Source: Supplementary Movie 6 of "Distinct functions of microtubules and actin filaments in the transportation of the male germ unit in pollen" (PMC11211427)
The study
The authors use live imaging, inhibitors and mutants in Arabidopsis thaliana pollen to ask how the male germ unit (the vegetative nucleus, VN, plus two sperm cells) is moved in pollen grains and growing pollen tubes, and what microtubules, actin filaments and their motors do in it.

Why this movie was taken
It is used to compare movement of the VN with movement of the cytoplasm around it. Pollen tubes express H2B-GFP (green), which labels the VN; the grey image is brightfield. No drug treatment or mutant is mentioned for this movie. Thin black arrows are computed vectors giving the velocity distribution of vesicles (particle image velocimetry, PIVlab). The thick black arrowhead at the right edge of each panel gives the tube growth direction, to the right. Three stacked panels are labelled by the authors' classification of the VN's movement: Forward (top), Pause (middle), Backward (bottom). Printed clock 0 to 20 s, 21 frames, about 1 s apart. Scale bars 10 µm.

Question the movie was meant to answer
How, if at all, does motion of the cytoplasm around the VN relate to the motion of the VN itself?

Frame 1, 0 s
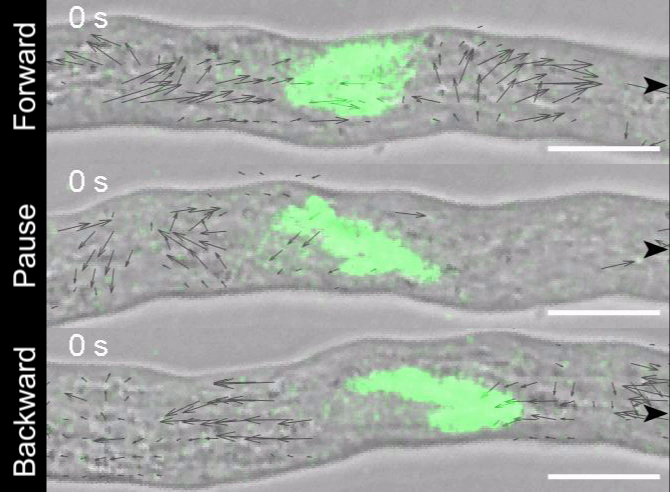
A pollen tube is a single tip-growing cell, and its vegetative nucleus (VN), marked here by H2B-GFP on chromatin, is usually linked to two sperm cells as the male germ unit, which must travel down the tube for fertilization. The sperm cells are not labelled here. In other work on pollen tubes, myosins hauling organelles along actin cables drive fast streaming, typically tipward along the cortex and back through the centre, while microtubules and kinesins contribute to positioning the germ unit. The VN could therefore be carried by the stream, pulled by its own motors, or both, and comparing vesicle vectors with nuclear displacement tests how closely the two are coupled.

At the start, each tube has a different flow around its VN. In the Forward tube, vesicles behind and well ahead of the nucleus head mostly tipward, though a few close to its front run back. In the Pause tube, vesicles behind the nucleus move in conflicting directions and few vectors appear ahead. In the Backward tube, strong rearward flow lies behind the nucleus and weaker rearward flow meets its front, with mixed directions nearer the tip. The VNs are lobed or drawn out, suggesting deformable nuclei. One frame cannot show nuclear motion, so flow and the authors' labels agree only provisionally.

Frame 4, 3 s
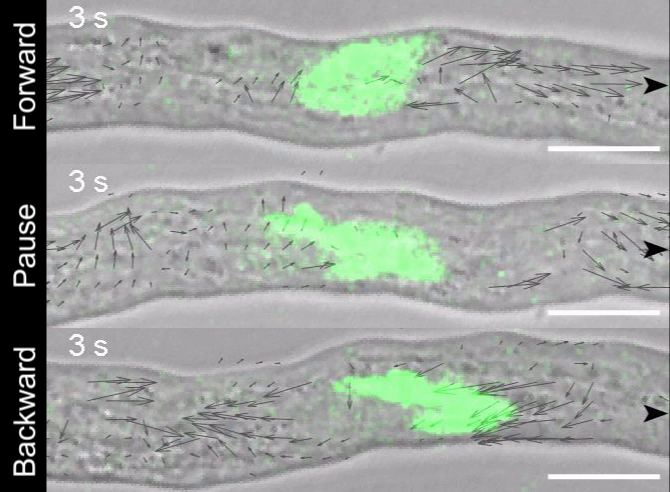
The Forward and Backward nuclei now shift in the direction of most of the flow beside them. The Forward VN advances just under 1 µm in 3 s, while vesicles ahead of it run strongly tipward; behind it, flow becomes weak and mixed, so a push from the rear alone is an unlikely explanation. The Backward VN retreats as rearward flow continues behind it, passes along its flank and then strengthens at its front. Its rear end moves about 1 µm, more than its front, so the nucleus stretches, as if pulled or dragged unevenly.

The Pause VN changes shape, its front broadening and its rear extending slightly, without clear net travel. Vesicles around it still move, but rearward flow at its front at 2 s is gone by 3 s, and vectors behind it point tipward or sideways. Brief, opposing forces probably cancel there. Shared direction fits drag by streaming, but also actin-myosin transport of both nucleus and vesicles, and cannot separate them.

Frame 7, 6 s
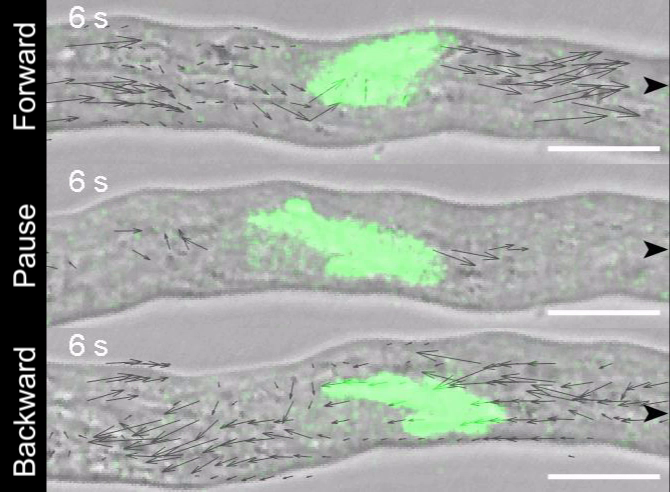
The Forward and Backward nuclei keep travelling with the surrounding cytoplasm, while the Pause nucleus deforms without following its flow. The Forward VN starts to stretch along the tube: its front advances about 2 µm in 3 s, its rear a little over 1 µm, and its outline grows longer and slimmer. Tipward flow persists ahead and returns behind it by 5 to 6 s, so a push from the rear may contribute, but the faster front suggests extra pull or drag at the leading end. In the Backward tube, rearward flow extends from ahead of the VN to well behind it, and both nuclear ends retreat about 1 µm, so the slight earlier stretching has given way to whole-nucleus transport. Vesicles near one side of the tube far behind still run tipward, so it is the local stream that matches. Vectors drawn over a VN may partly track the nucleus itself.

The Pause VN's front stays put while its rear extends about 1 µm backward, although vesicles ahead of it and farther behind run mostly tipward at 4 to 5 s. Simple drag explains this poorly; probably its front is held while motors or an unseen sperm-cell link pull its rear.

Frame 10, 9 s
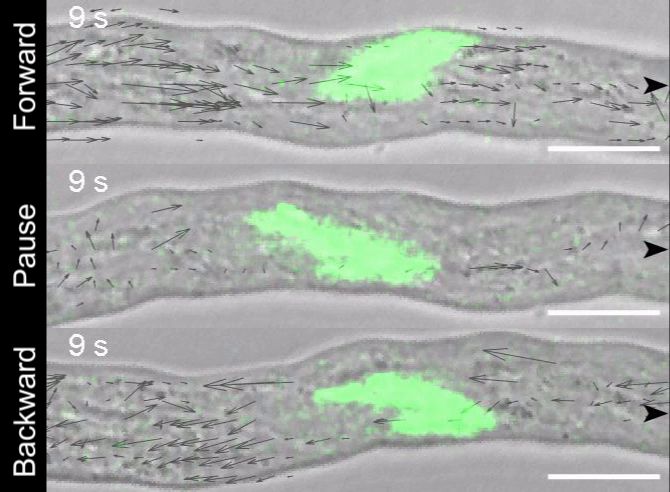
The Forward VN is being drawn out further along the tube. Its front advances about 2 µm in 3 s, its rear about 1 µm. The front does not slow as the tipward flow ahead weakens after 7 s, and the rear creeps forward by less than half a micrometre a second, without a jump when flow behind it strengthens by 8 s. Nuclear motion therefore shares the stream's direction but does not follow its strength closely. Probably a force acts at the leading end, such as motors on the nuclear surface, with the rear following.

The Backward VN retreats nearly 1 µm at both ends. Strong rearward flow continues behind it, although few vectors remain at its front by 9 s, so a push from the front is a less likely explanation.

The Pause VN's main mass slides rearward by about 0.6 µm. Its front draws back by about the same amount while the thin rear end holds, even as vesicles ahead run tipward. The front is therefore not rigidly held, and the nucleus moves against the flow at its front; pulling from the rear or elastic recoil after the earlier extension is more likely than drag by that flow.

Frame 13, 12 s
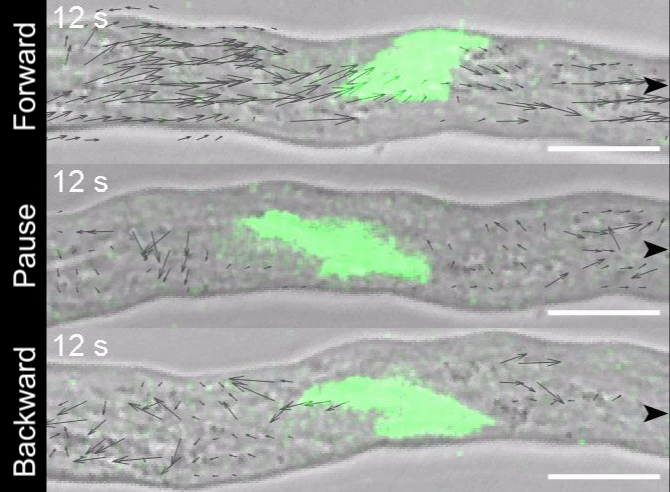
The Forward VN now makes its fastest run so far and shortens as its rear catches up: its body advances about 1.9 µm in 3 s, the rear about 2 µm and the leading tip about 1 µm. Tipward flow behind it strengthens and reaches the rear by 11 to 12 s, so the stream may be pushing or carrying it, though elastic recoil after the earlier stretch would look similar for the rear.

The Backward VN stretches again, because its narrow leading tip lags while the rest keeps retreating. The body moves back about 1.2 µm and the rear about 1 µm, mostly in the last second, but the very tip stalls even while vesicles ahead run strongly rearward at 10 to 11 s, and it is drawn into a point by 12 s. By then flow behind is weaker and mixed, and vesicles ahead have turned tipward. Uniform drag explains the stalled tip poorly; probably the tip is tethered while motors or the earlier stream draw the body back.

The Pause VN's front slips back by about half a micrometre amid disorganized flow, so it is not fully anchored. Overall, the stream predicts the direction of travel better than the timing or movement of each nuclear end.

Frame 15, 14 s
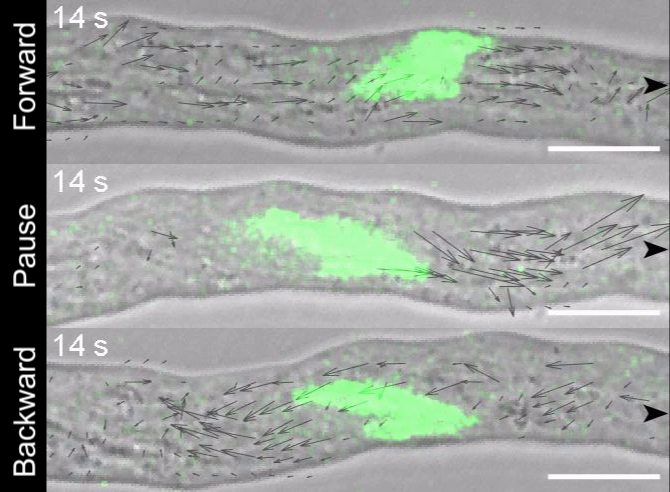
The Backward VN's front now lets go and catches up in a single step. By 13 s its tapered tip has sprung back about 1.5 µm and blunted, and the rear has retreated about 0.7 µm, so the nucleus shortens; the following second adds little. Vesicles at its front are running weakly or tipward at both 12 and 13 s, and coherent rearward streaming ahead, along the flank and behind appears only at 14 s. Release of a tether with elastic recoil is therefore a likely cause of the step, and a push from the stream at its front is not.

The Pause VN gives the clearest mismatch so far. Vesicles just ahead of it surge tipward by 14 s, yet its front barely moves and its indistinct rear shows no reliable change. It probably resists drag through a cytoskeletal or sperm-cell link, although a nuclear response could lag beyond this interval.

The Forward VN advances a little under 1 µm overall, its rear about 1 µm and its front about 0.6 µm, so it continues to shorten slightly. Flow behind weakens by 14 s while tipward flow strengthens ahead, so a sustained rear push is not clearly required.

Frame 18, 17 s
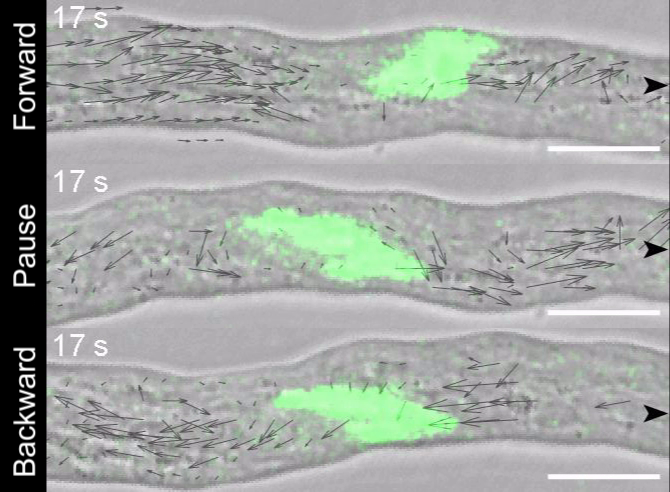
The Backward nucleus retreats steadily although its stream falters. Its body moves back by about 0.8 µm by 15 s, as rearward flow passes along its flank and front, and then by about 0.5 µm in each of the next two seconds, including at 16 s, when flow beside it becomes sparse or sideways. Both ends retreat about 1.7 µm in all, but not together: the front does most of its travel by 15 s and the rear by 17 s, as vesicles at the front run back again. Streaming or shared motor activity may set the pace at 15 s, but the continued travel at 16 s suggests a pull that does not depend on the stream beside the nucleus, unless flow continues outside the focal plane.

The Forward VN comes to a halt: its tip gains at most about half a micrometre by 15 s and then holds, while its rear draws in about 1.3 µm by 16 s and then stops too. Vesicles ahead keep running tipward, and the strong flow far behind at 17 s weakens before reaching the nucleus. The front is probably restrained.

The Pause VN stays put even as vesicles behind and beside it turn tipward at 15 to 16 s. At 15 s some vesicles ahead run back toward it, so opposing flows may briefly cancel, but by 16 s the flow around it is mostly tipward. This strengthens the case for resistance to drag, probably by a cytoskeletal link.

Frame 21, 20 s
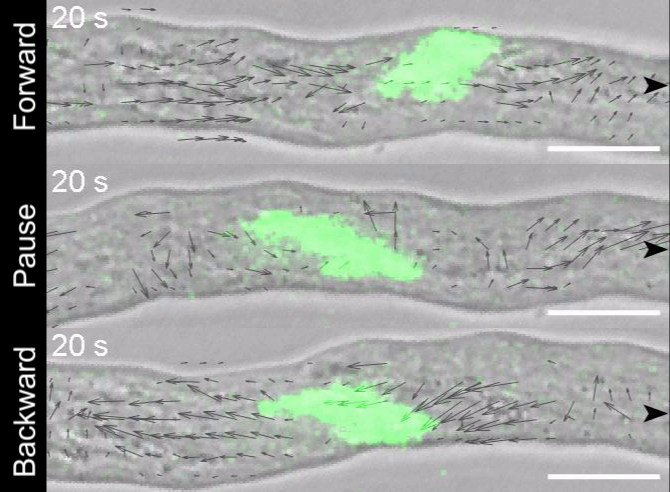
The Backward VN keeps riding a rearward stream at about 0.4 µm a second, while its two ends move in turn. Its rear leads by about 0.8 µm by 18 s, against about 0.3 µm at its front, despite strong rearward flow against that front. As rearward flow spreads ahead and along the flank, the front then retreats to a total of about 1.8 µm by 20 s, more than the rear's 1.5 µm, and the nucleus shortens. Drag on the front alone would not favour the rear first; motor pulling at the rear, then recoil plus streaming, is probable.

The Forward VN stays almost stalled: its rear creeps forward about 1 µm, partly in the last second, and its tip gains nothing lasting, although vesicles behind and ahead run mostly tipward. This supports restraint at its front. The Pause VN slips rearward once, by about half a micrometre between 17 and 18 s, and then holds, even though the flow farther ahead runs tipward. Its small movements therefore go against the stream ahead of it rather than with it.

Overall, coherent flow matches travel direction, but nuclei can resist it. Streaming probably assists a nucleus also held and pulled by cytoskeletal links; this correlation cannot identify the motors.

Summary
The vegetative nucleus (VN) is a large, deformable cargo in a streaming cytoplasm. In other work, actin and myosin drive streaming (PMC7744591), while microtubules and kinesins are proposed to help move the male germ unit (PMC7921805). In the Forward tube, the VN advanced 7 to 8 µm overall. Its front stretched ahead at 3–9 s, the whole nucleus ran fastest at 9–12 s as its rear caught up, and it almost stopped after 16 s while the rear crept forward. Vesicles beside it ran mostly tipward, apart from mixed flow behind it early on. In the Backward tube, the nucleus retreated about 8 µm, at roughly 0.4 µm a second, in mostly rearward flow. It stretched by 12 s because its leading tip lagged, shortened in one step by 13 s while flow ahead was still mixed, and shortened again by 20 s. In the Pause tube, flow was often sparse or conflicting, but vesicles ahead ran tipward repeatedly (4–9 s, 14–18 s), while the VN crept the other way: its body drifted rearward about 1.5 µm in 20 s, including one half-micrometre slip at 18 s. Streaming probably assists a nucleus that is also held and pulled by cytoskeletal links.

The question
The movie answers this partly. VN direction matches the prevailing flow: tipward around the Forward nucleus (6, 12 s), rearward around the Backward nucleus (6, 14, 20 s), and without sustained common direction on both sides of the paused one (0, 12 s). The match is incomplete. The Pause VN does not follow the tipward surge at 14 s, the Forward VN nearly stalls by 20 s despite tipward flow, and the Backward VN's front springs back by 13 s, before coherent flow returns, and its body keeps retreating at 16 s when flow beside it is sparse. The movie shows correlation, not cause: streaming could drag the nucleus, or shared motors could move both. It shows one tube per class, vectors over the VN may track the nucleus itself, and events one second apart cannot be ordered safely because it is not stated which pair of frames each vector map compares.

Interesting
First, the VN's ends move in turn, with stretching and then shortening (Forward 3–12 s, Backward 12–13 s). This could mean separate pulling and tethering sites plus elastic recoil. Companion movies of this study mark microtubule and actin contacts at both the leading and trailing edges of the VN, so such sites are plausible, though none is visible here. I am confident of the shape changes, less so of the cause. Laser-cutting near one end, or imaging microtubules, actin and nuclear-envelope linkers, would test it.

Second, the Pause VN drifts slowly rearward although flow ahead of it often runs tipward. A sperm-cell link or microtubule motors could hold or pull it. The drift is small and its rear edge indistinct, so confidence is moderate. Labelling sperm cells and comparing kinesin mutants or microtubule depolymerization would help.

Third, flow often runs one way across much of the visible tube near moving nuclei (Forward 12 s, Backward 20 s). Balancing return flow probably lies outside the focal plane, so a nucleus's depth could determine which stream it meets. This is speculative. Fast three-dimensional imaging of vesicles, actin and VN would test it.

